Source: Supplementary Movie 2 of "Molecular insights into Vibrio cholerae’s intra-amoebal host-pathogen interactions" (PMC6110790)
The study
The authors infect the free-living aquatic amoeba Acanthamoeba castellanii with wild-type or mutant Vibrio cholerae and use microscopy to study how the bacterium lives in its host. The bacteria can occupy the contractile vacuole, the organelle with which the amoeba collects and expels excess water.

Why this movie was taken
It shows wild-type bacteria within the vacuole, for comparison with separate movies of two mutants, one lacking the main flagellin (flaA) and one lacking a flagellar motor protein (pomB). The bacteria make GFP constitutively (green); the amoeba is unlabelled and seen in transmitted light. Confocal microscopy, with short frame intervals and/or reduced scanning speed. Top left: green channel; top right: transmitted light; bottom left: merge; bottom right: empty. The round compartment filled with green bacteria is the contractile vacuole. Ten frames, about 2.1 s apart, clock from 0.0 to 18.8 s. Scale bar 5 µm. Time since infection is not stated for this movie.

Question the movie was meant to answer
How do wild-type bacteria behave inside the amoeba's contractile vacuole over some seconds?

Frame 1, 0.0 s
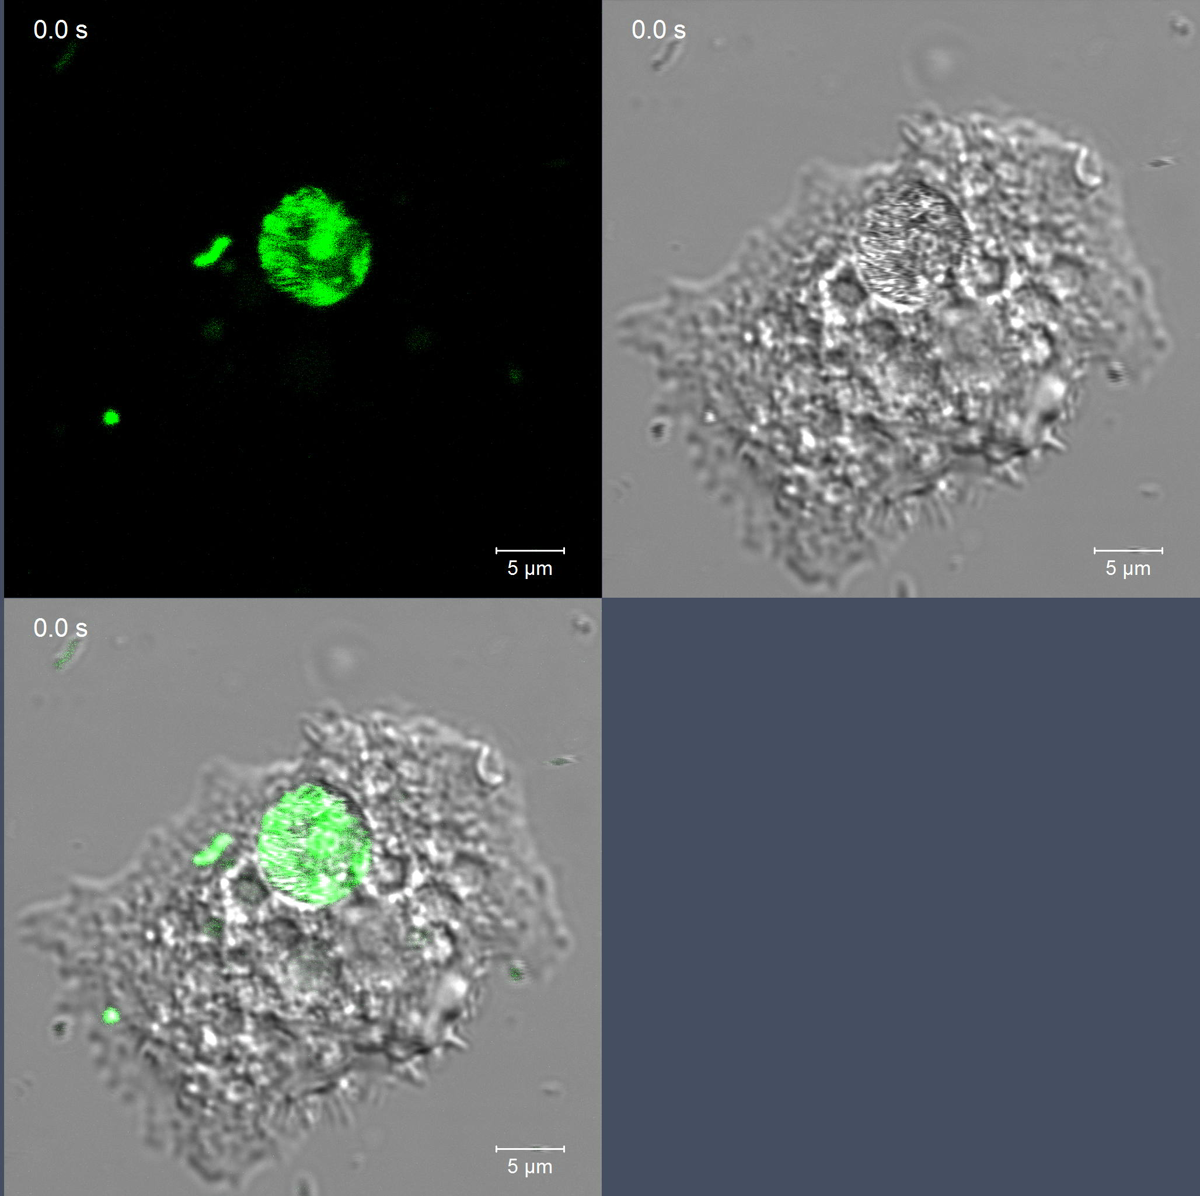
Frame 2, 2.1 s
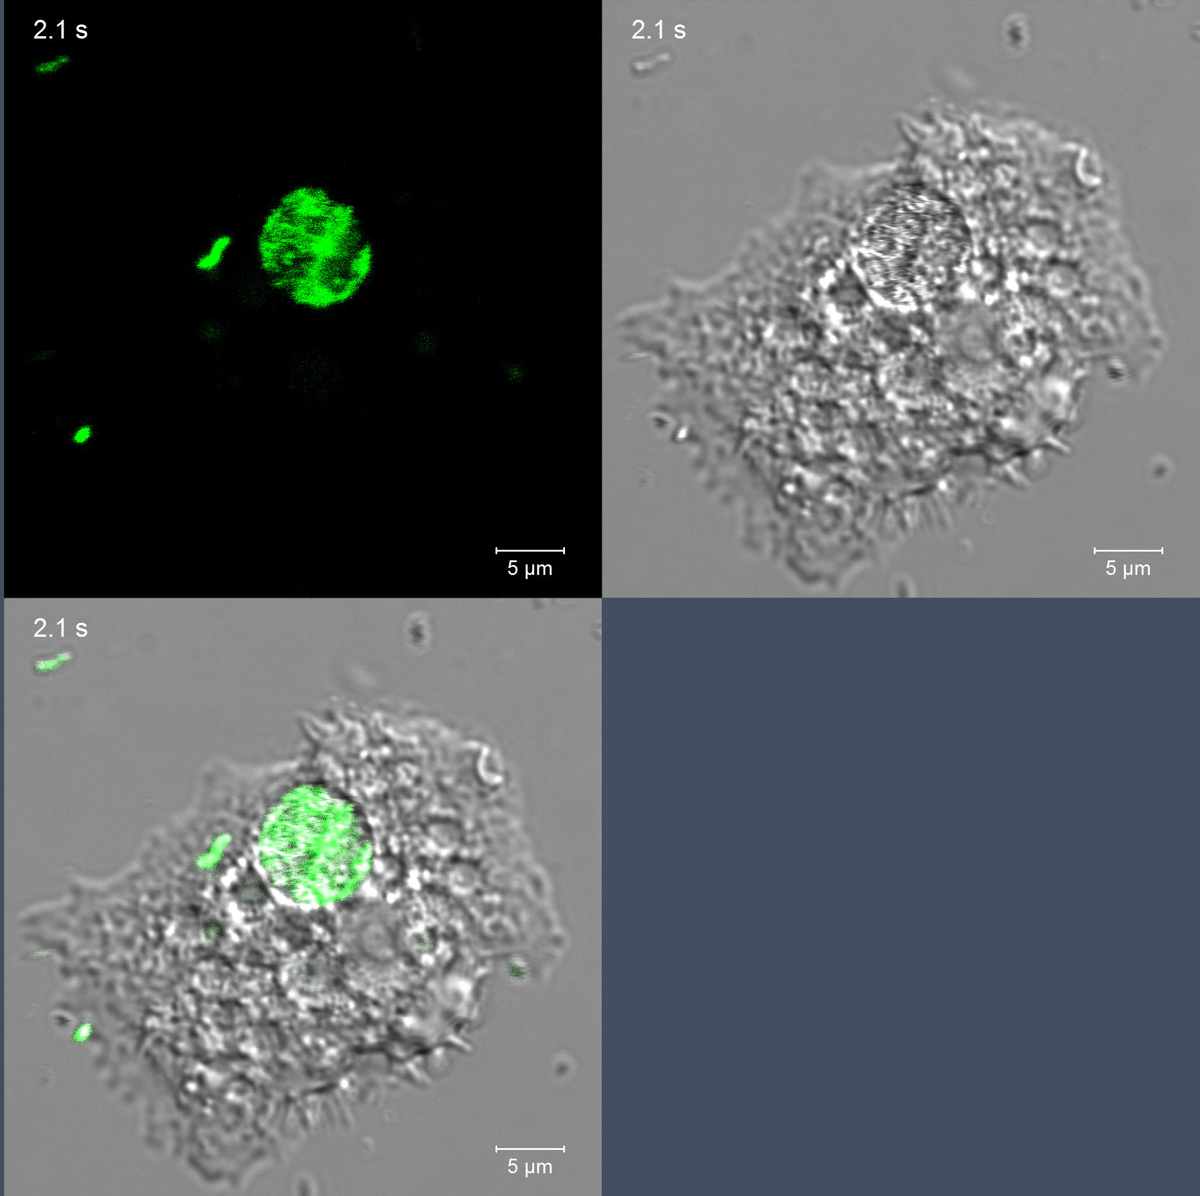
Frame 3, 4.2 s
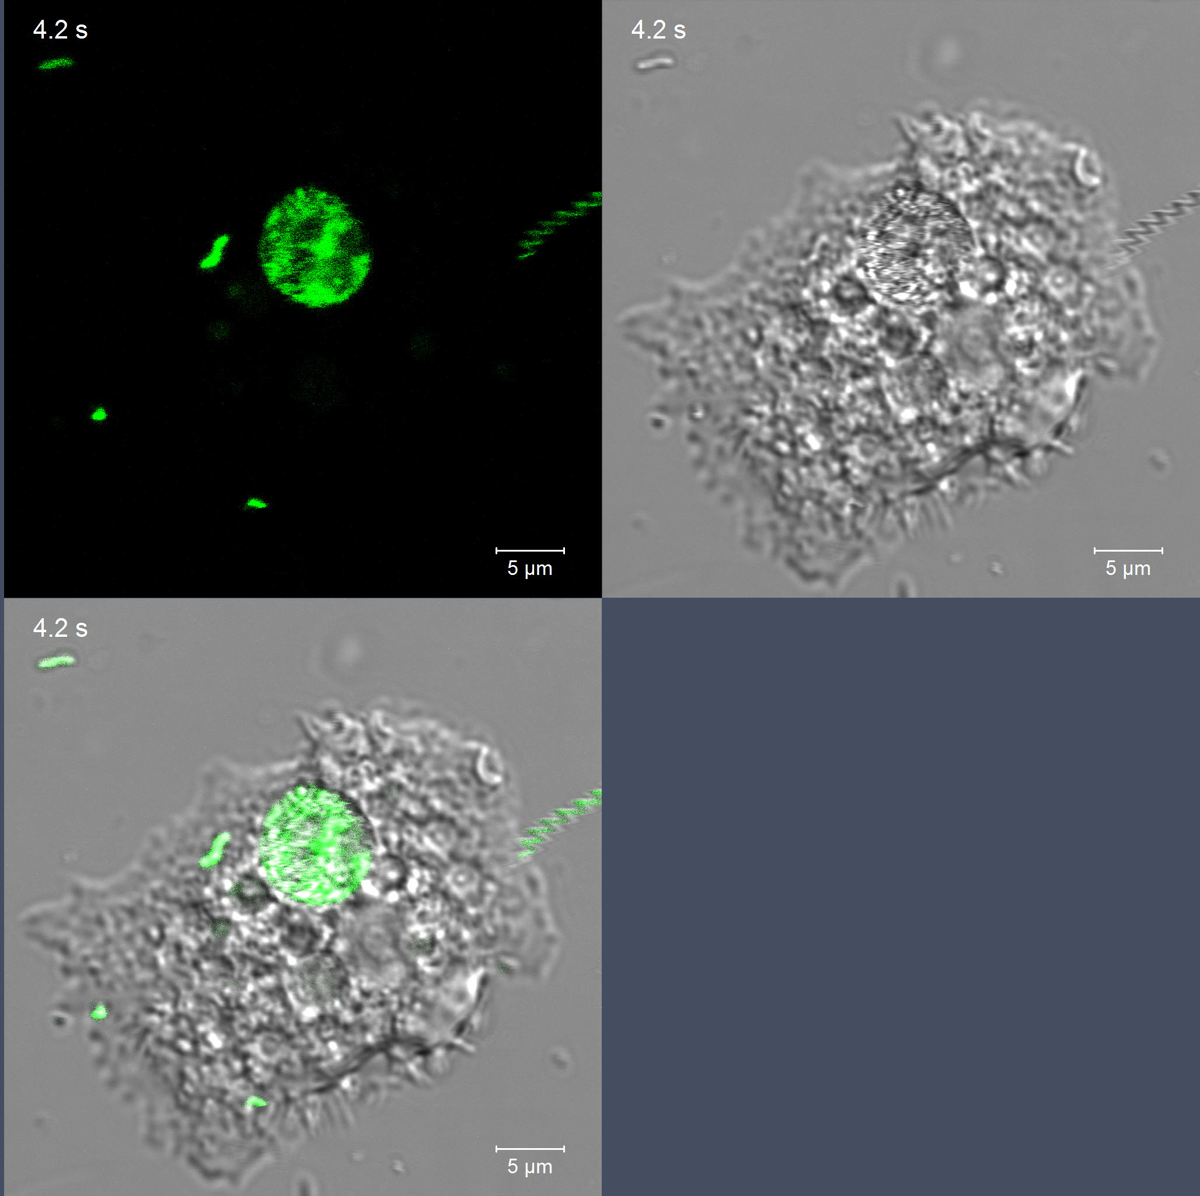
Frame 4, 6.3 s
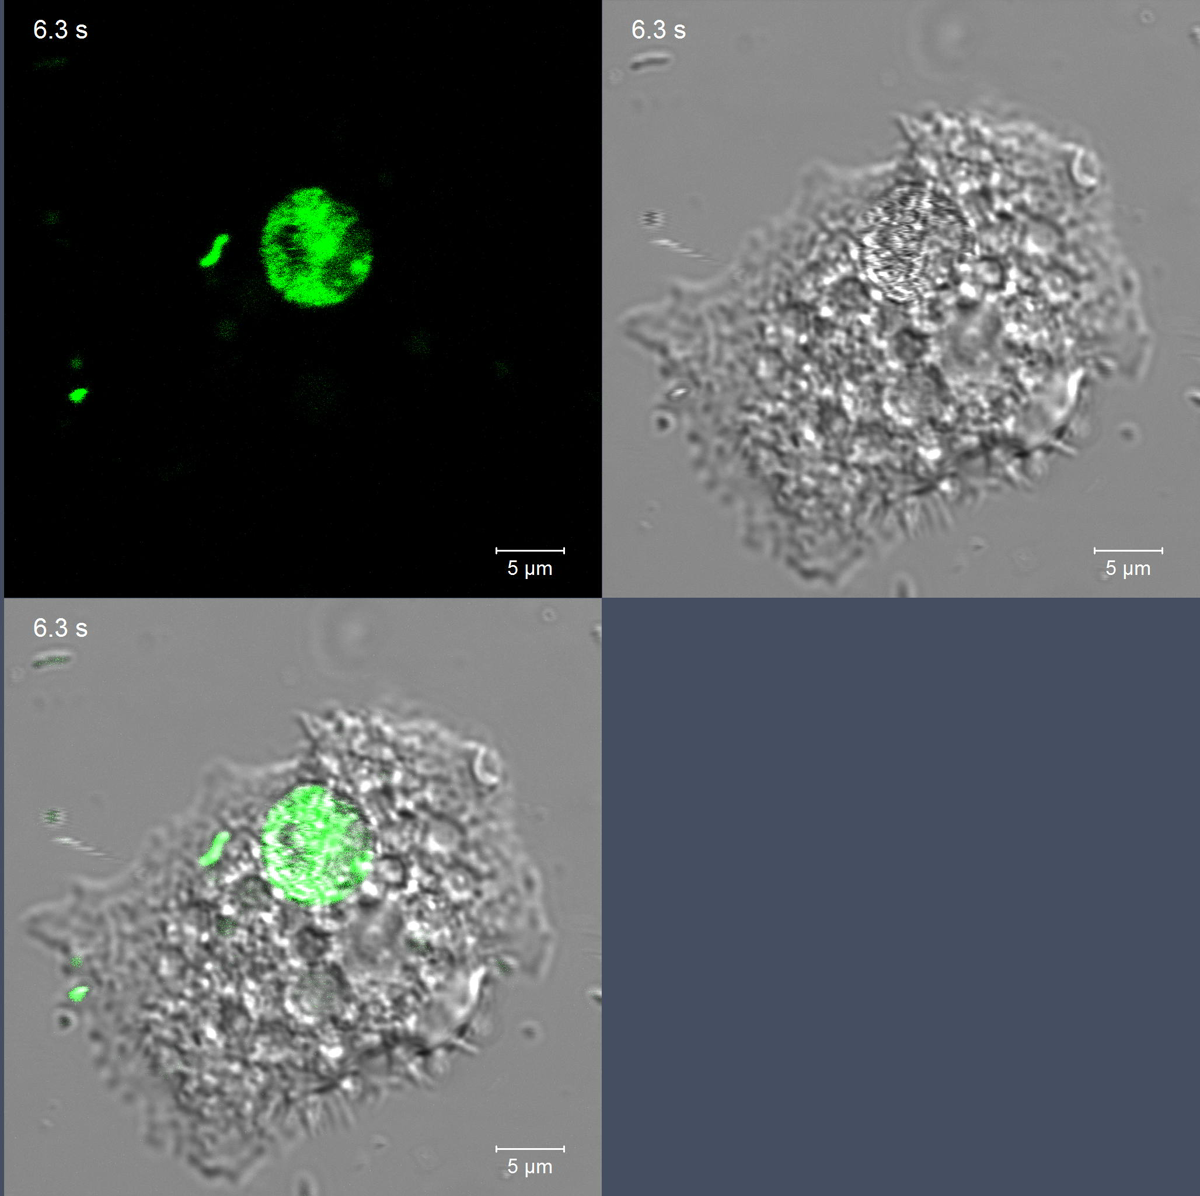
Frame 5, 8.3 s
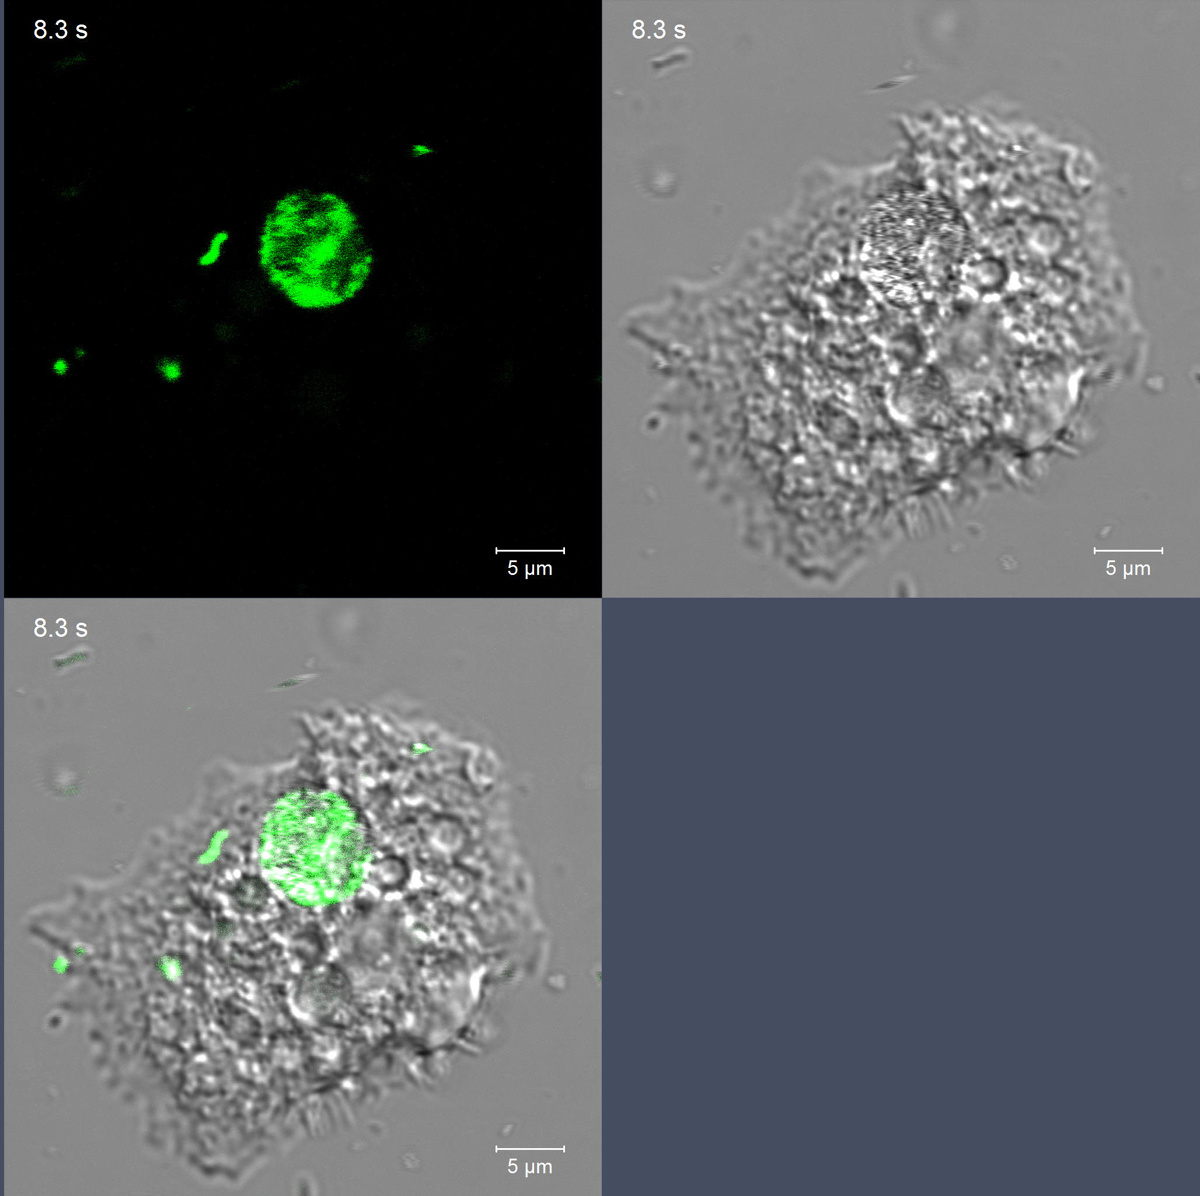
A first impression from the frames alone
A lasting bacterial arrangement persists inside a rapidly mixing vacuole. Seen: the central GFP patch, the core of the base crowd, the small spot and the GFP-poor zone between centre and opposite wall keep their places for 18.8 s, while GFP elsewhere regroups in every 2.1 s interval. Transmitted light is granular there and streaked elsewhere. Free swimmers in a simple sphere should erase such a pattern within seconds. Inference: a non-swimming or clumped subpopulation, attachment to the inner membrane, an early microcolony, or an organelle indenting the vacuole and excluding cells from the thin zone. Constant refilling of the same places by swimmers remains possible. A planktonic and a sessile state side by side in one vacuole would bear on how the niche is colonised.

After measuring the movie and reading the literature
Swimming cholera bacteria leave one vacuole side unmixed
In one amoeba's water-collecting vacuole, swimming cholera bacteria are rearranged every two seconds on one side, while on the other side bright and thin zones keep their places for 19 seconds; the cause is untested, and cell contents bulging into the vacuole is as good an explanation as bacteria that have settled, or better.

The tests that would settle the cause were not possible: no membrane label, z-stack or bleaching, and no second live wild-type vacuole (0 of 4 other movies opened). What follows concerns one vacuole over ten frames.

Seen. Wild-type bacteria streak along the scan lines because they swim during scanning. On the left the GFP pattern is remade every 2.1 s; on the right it correlates 0.69 at 2.1 s and 0.66 at 18.8 s. Regions picked on odd frames hold on even frames: patch core and thin zone in 5 of 5, base core in 4 of 5. Fine texture persists in patch, base, thin zone and rim lobe (0.45-0.53), not on the mixing side (about 0). Transmitted light agrees, except at the base (0.18), which is streaked. The measure detects plain immobility in ΔflaA (0.94-0.98). The observation is therefore confirmed, with limits: patch area varies five-fold, the upper patch varies like the mixing side, and the spot is weak.

Inferred. I favour vacuole shape, with swimmers refilling the spaces. The GFP outline is dented on that side, and transmitted light over the thin zone persists like neighbouring cytoplasm. The Fig. 6b still, apparently the same vacuole at an unknown interval, shows the patch, wedge and lobe again with a notch by a vesicle. Against this, the dent fluctuates, the transmitted-light rim looks round, and the vesicle becomes indistinct in frames 7-10 while the pattern stays. Shape also does not explain why the centre is so bright.

Resting or wedged cells remain the main rival. Patch texture is less stable than that of the resting rod (0.49 against 0.88) and ΔflaA cells, but saturation lowers it, and the drifting rod itself has a static share of only 0.36. So the data cannot tell these apart. A matrix microcolony has no direct support; electron micrographs of another vacuole show separate cells.

The paper says wild type is highly motile and mutants more static; the passages read do not describe a fixed zone in a wild-type vacuole, though Fig. 6b displays it. Literature searches found no match, but the group's 2016 paper was unavailable. The nearest other papers opened concern evolved loss of motility and Bordetella in contractile vacuoles. Interest is modest.

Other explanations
1. Non-swimming, crowded, wedged or membrane-attached cells, possibly beside an indentation: about 30%. For: persistent texture in both channels, little streaking in patch (0.15 in transmitted light against 0.85-1.27 on the left), a spot of about cell width in 8 of 10 frames. Against: patch texture correlation 0.49 against 0.88 for the resting rod in the same band; static share 0.39 against 0.94-0.98 for ΔflaA; no cell outline resolved. This argument is limited: the resting rod itself scores only 0.36 for static share because it drifts, one loose ΔpomB cluster also scores 0.36, and saturation lowers patch texture. So immobile cells are not excluded.
2. Matrix-bound early microcolony: about 5%. For: authors invoke Vibrio polysaccharide in vacuole rupture. Against: no matrix marker here; micrographs of another WT vacuole show separate cells.
3. Swimmers accumulating by flow or wall effects in an undeformed sphere: about 7%. For: streaked base. Against: central patch, fixed asymmetry, dent.
4. Imaging artefact: about 3%. Against: drift under 3 px, no repeats, mixing side of the same frames decorrelates. Saturation and display scaling remain limits.

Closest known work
Nearest, PMC6110790 (source; opened by passages): same movie; WT motile, mutants static in the vacuole, VPS-dependent agglutination discussed. Left as new: fixed and mixing zones side by side within one WT vacuole, unstated in the passages read though visible in Fig. 6b.
PMC8857207 (opened by passages): long co-culture with A. castellanii yields less motile V. cholerae with flrA mutations; an evolved population effect over weeks, not space within a vacuole.
PMC10100856 (opened by passages): Bordetella enters Acanthamoeba contractile vacuoles; no matched passage on mixing or fixed zones.
PMC4741415 (abstract only): motile and biofilm lifestyles of V. cholerae; background.
The group's 2016 paper cited by the source was not found in the database, so it was not checked.

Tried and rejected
Bleaching as an exchange test: uninformative, one bleach history for the whole vacuole. Rod intensity in a fixed box: rod drifts. Wide-window spot tracking jumped to neighbouring bright cells. Static share as proof of mobility: fails on the drifting rod, which scores 0.36. Residual autocorrelation does not by itself separate refilled from static regions, since ΔflaA also gives 0.09-0.24 on its very small residual. GFP anisotropy: confounded by outline direction, so transmitted light was used too. Movie 5 WT vacuole: saturated.

